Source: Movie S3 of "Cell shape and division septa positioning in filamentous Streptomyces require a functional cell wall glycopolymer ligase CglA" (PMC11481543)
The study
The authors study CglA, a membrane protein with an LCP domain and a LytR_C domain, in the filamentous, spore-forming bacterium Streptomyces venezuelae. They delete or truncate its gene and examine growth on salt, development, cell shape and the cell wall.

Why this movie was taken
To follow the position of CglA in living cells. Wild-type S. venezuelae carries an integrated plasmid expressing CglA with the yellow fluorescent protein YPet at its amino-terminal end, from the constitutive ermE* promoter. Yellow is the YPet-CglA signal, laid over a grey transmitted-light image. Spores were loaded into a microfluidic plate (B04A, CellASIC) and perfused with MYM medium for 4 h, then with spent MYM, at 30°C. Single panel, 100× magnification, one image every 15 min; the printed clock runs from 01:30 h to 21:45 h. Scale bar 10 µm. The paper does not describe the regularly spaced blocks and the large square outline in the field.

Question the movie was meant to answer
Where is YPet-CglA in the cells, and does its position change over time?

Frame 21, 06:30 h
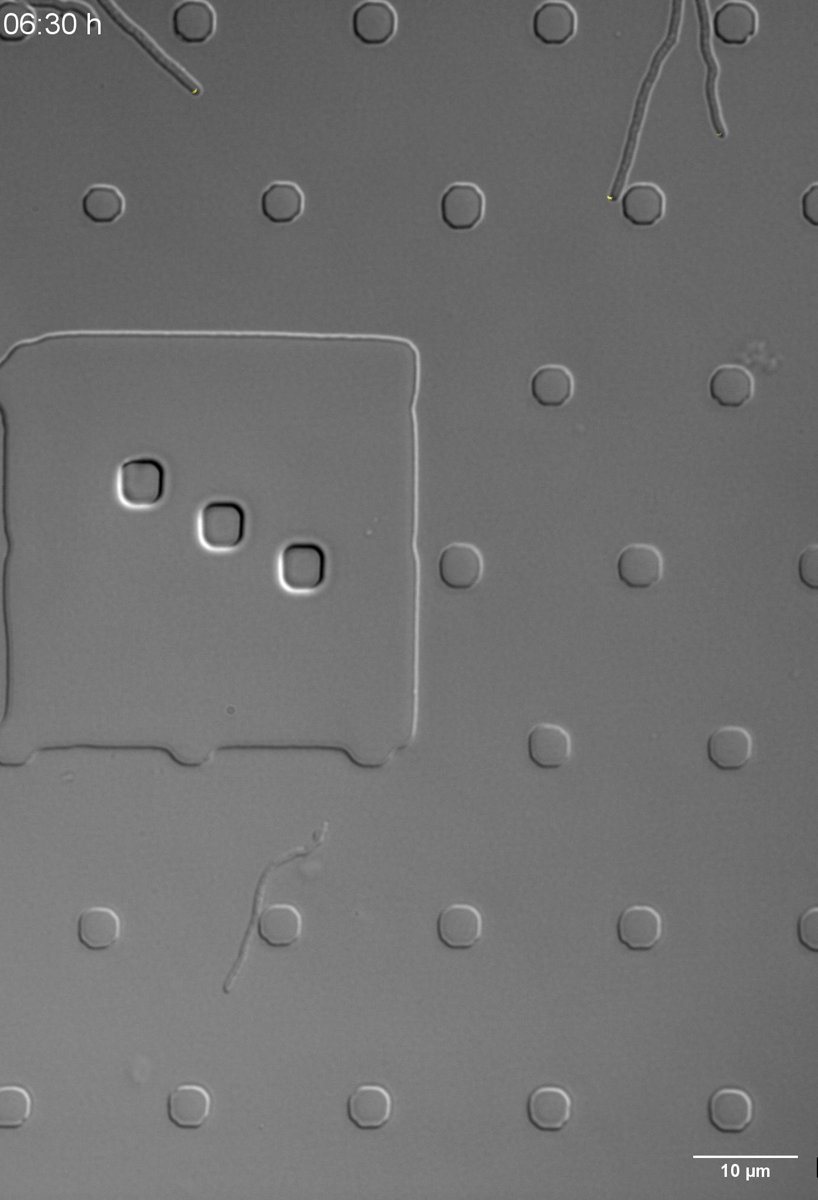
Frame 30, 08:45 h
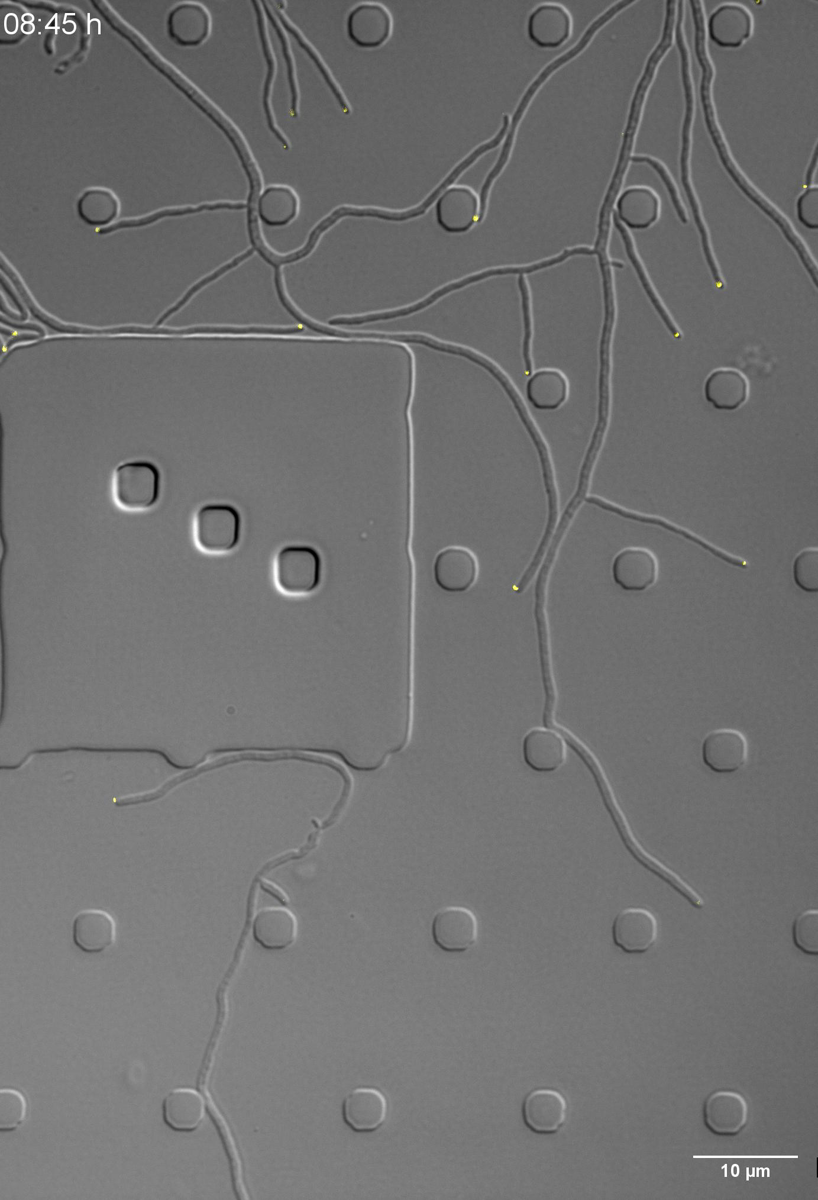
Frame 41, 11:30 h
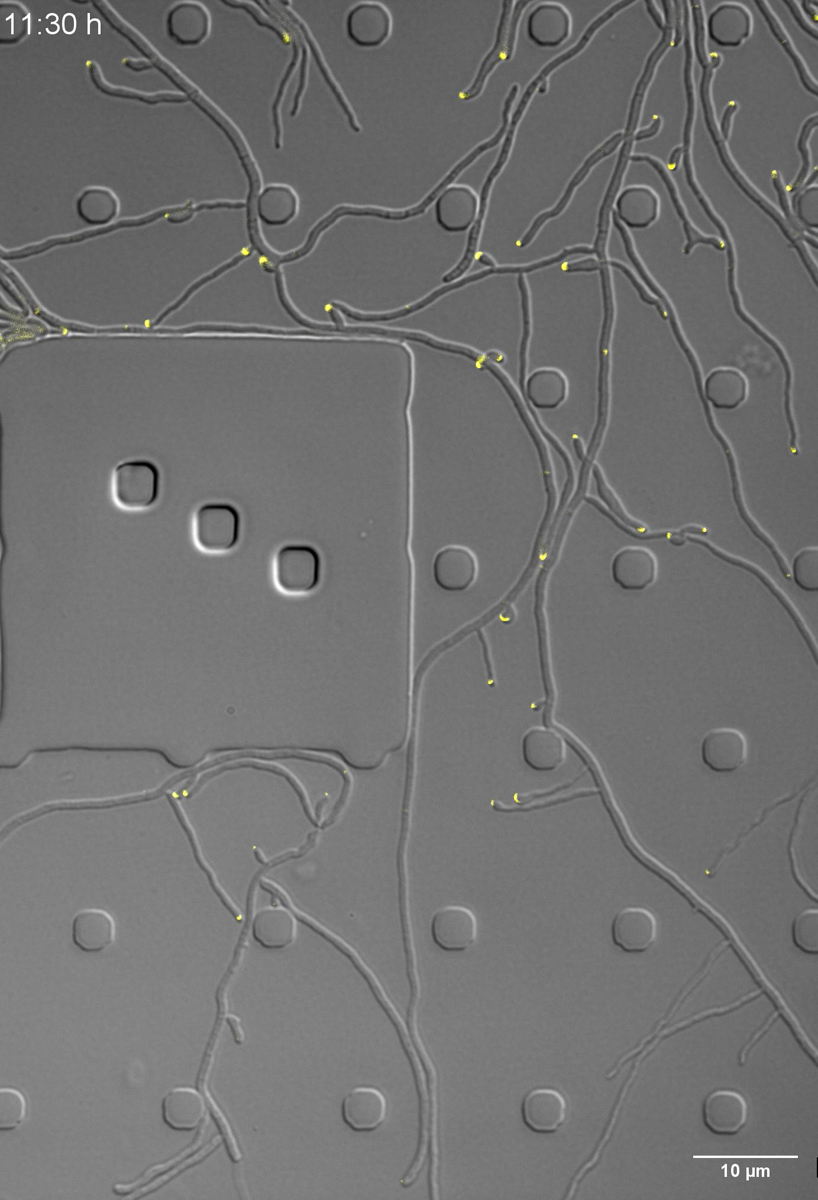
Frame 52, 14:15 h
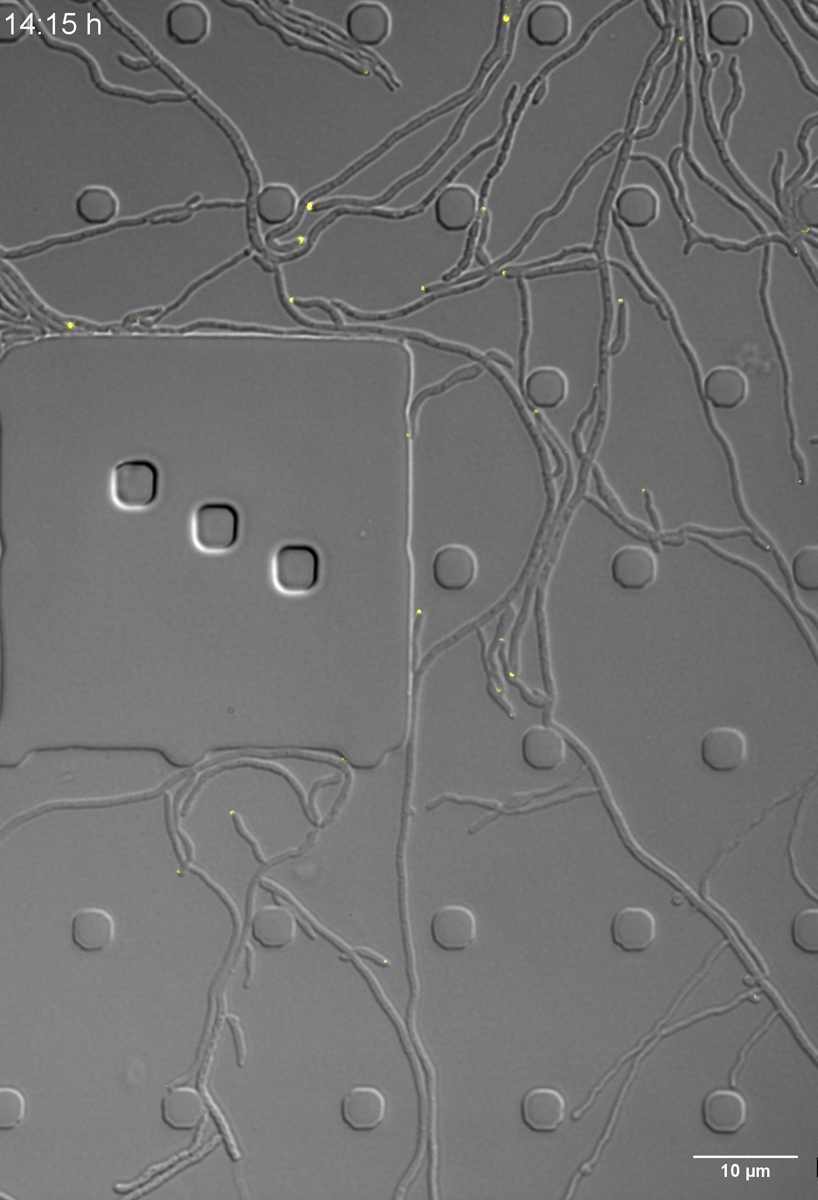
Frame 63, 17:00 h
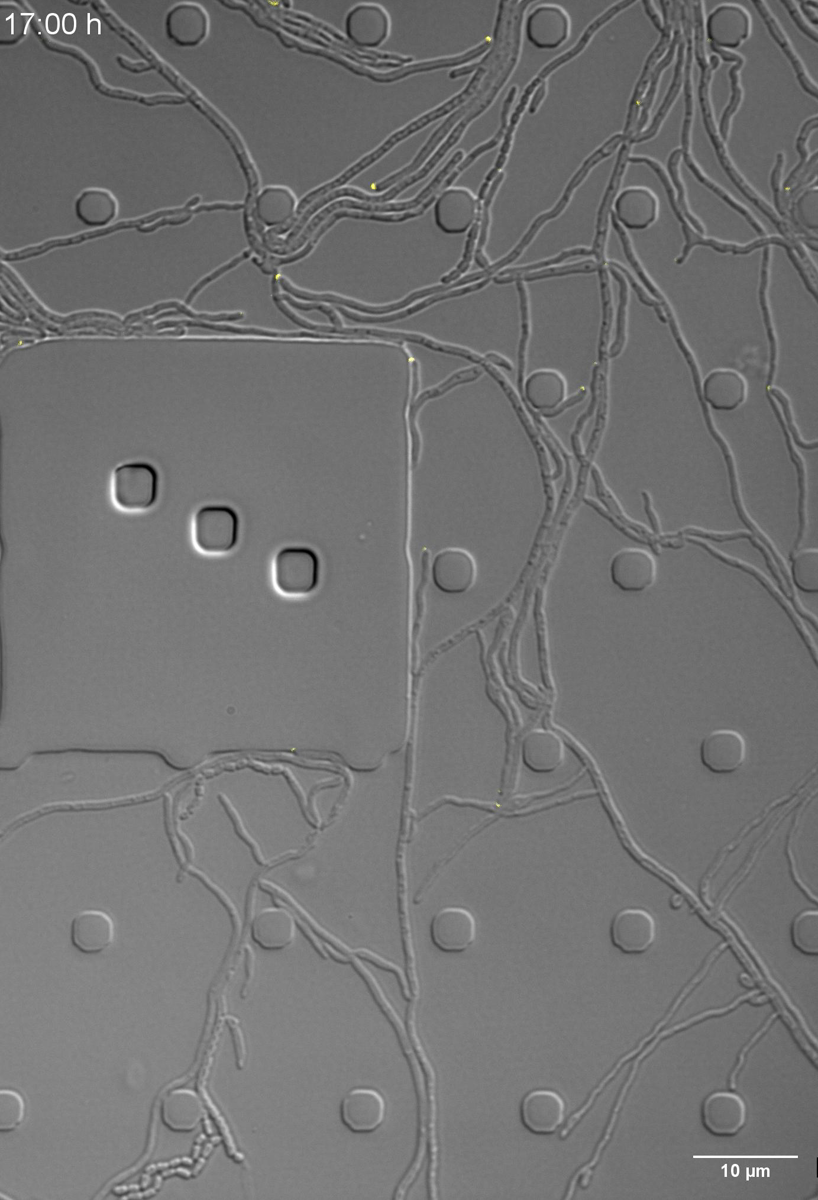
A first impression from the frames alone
A dormant branch gains YPet-CglA foci at both of its ends at about the same time. Seen: the branch grows from the trunk, reaches the hypha on the square's edge at about 08:15 h and shows no clear focus at 08:45-09:30 h. By 10:45 h bright foci sit at its far end and at its base beside the trunk, both lasting to about 12:15 h; the far end then produces short outgrowths with two foci by 13:00 h. Established: new Streptomyces tips normally arise on side walls through DivIVA foci. Inference: if a cross-wall has isolated the branch, it may behave as a separate bipolar compartment whose old junction becomes a new pole. Its timing matches the reactivation of the neighbouring stalled tip, hinting at a shared cue.

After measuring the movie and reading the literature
A stalled branch buds again at both ends
A side branch of a thread-forming bacterium, after stopping against another thread, regained growth-zone protein spots and small buds at its tip and near its base within half an hour, during a wave of new branching that makes the matching times unremarkable.

CglA attaches glycopolymers to the cell wall, and its yellow fusion marks where hyphae build wall. The question is whether a branch that stopped growing restarted at both ends together, as a walled-off unit might. No septum marker is present, so the wall itself is untested.

The event is real, in one branch. The diagonal branch loses its tip focus at frame 27 and meets the hypha on the square's edge at frame 28. Signal returns at the far end from frame 34 and near the base from frame 36; both are bright by frame 38 while the middle stays dark. The basal spot lies on the branch, beside the junction, and each spot raises only a tiny bud.

Two parts of the first account change. Of the two foci at the far end at 13:00 h, one comes from the edge hypha, where a transverse band became a bud. The 'reactivated' neighbouring tip is mostly a fresh lateral branch from the hypha beneath.

The timing alone is not evidence for a link. Of 80 persistent foci, 46 begin between frames 33 and 42. Pairs drawn from frames 32-46 begin within two frames in 37% of cases, and 51% in the upper field. Of six stalled tips or branches, one pairs its ends; one regains only its tip focus and splits, four stay dark.

Some measurements lean the other way. Neighbouring foci start closer in time than shuffling predicts (p 0.017 within 131 px; 0.041 without this pair). A trend from upper to lower field, median frame 35 against 41, accounts for this in all tracks, but the 20 strictly new foci remain borderline (p 0.05-0.08). Expected new foci on this branch are 0.34 to 0.78, so two exceeds the mean, although the branch was picked afterwards. A local cue is therefore open.

FtsZ rings occur near branch bases in wild-type hyphae of Movie S1, and one is followed by a branch at its site, so a cross-wall here is plausible but unseen.

The paper reports CglA at tips, its loss on arrest and signals preceding branches; its Fig. 4 excludes this branch. DivIVA work shows that foci precede branches. What remains is one unreported case, which I read as ordinary re-branching in a passing wave (inference, about 0.75). Septum and DivIVA labels over many contact-stalled branches would settle it.

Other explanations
1. Bipolar compartment: a cross-wall seals the base and the old junction becomes a pole. Likelihood 0.12, untested. For: basal focus is on the branch side of the junction, faint at frames 36-37; FtsZ-YPet rings occur near branch bases and forks in vegetative wild-type hyphae, and at one site a ring precedes a branch (seen by eye, not counted). Against: no septum marker, no wall resolved, the basal bud is lateral, and 0 of 5 other stalled tips or branches repeat it.
2. Shared local cue linking this branch and its neighbours. Likelihood 0.08 as an addition to the burst. For: raw local clustering of onsets and the borderline strict test. Against: clustering of all tracks vanishes once the upper-to-lower trend is removed; the 'reactivated neighbour' is a lateral branch of another hypha.
3. Display or expression rise reveals foci already present. Likelihood 0.05 as full explanation, probably a contributor. For: diffuse yellow also rises in some hyphae at frames 33-38. Against: outgrowth follows the foci.
4. Basal focus belongs to the trunk. Likelihood below 0.05: separate spot on the branch at frames 36-43.

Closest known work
Nearest: PMC11481543 (source, opened): same protein, movie, tip and branch-site signal. Left as new: one branch that lost its tip signal and regained growth zones at tip and base.
PMC3297577 (opened, passages): in S. coelicolor DivIVA foci mark branch points before outgrowth and mostly split from tip foci. Same: focus precedes lateral growth. Differs: other protein and species; here foci appear on a branch with no visible tip focus, which could hide small remnants.
PMC8748795 (opened, passages): S. venezuelae vegetative cross-walls need FtsZ and SepX; passages read say nothing on branch bases becoming poles.
PMC4990651 (opened, passages): cross-membranes subdivide young hyphae; makes closed compartments plausible only.
PMC13432765 (abstract opening only): polarisomes form growth zones on lateral walls.

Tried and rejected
Synchrony as evidence: the field and upper-field onset spreads make a gap of 2 frames or less common, 37% and 51%. Local coupling of onsets: raw test positive, mostly explained by an upper-to-lower trend, borderline for strict new foci; left open. Basal focus in trunk: rejected. Repeated frames or drift: rejected. Cross-wall at the base: not visible in transmitted light. Side note: three transverse yellow bands, at (297,252), (386,210) and (250,218), rise and fade by about frames 38-46 with no evident outgrowth. Searches found no closer case.

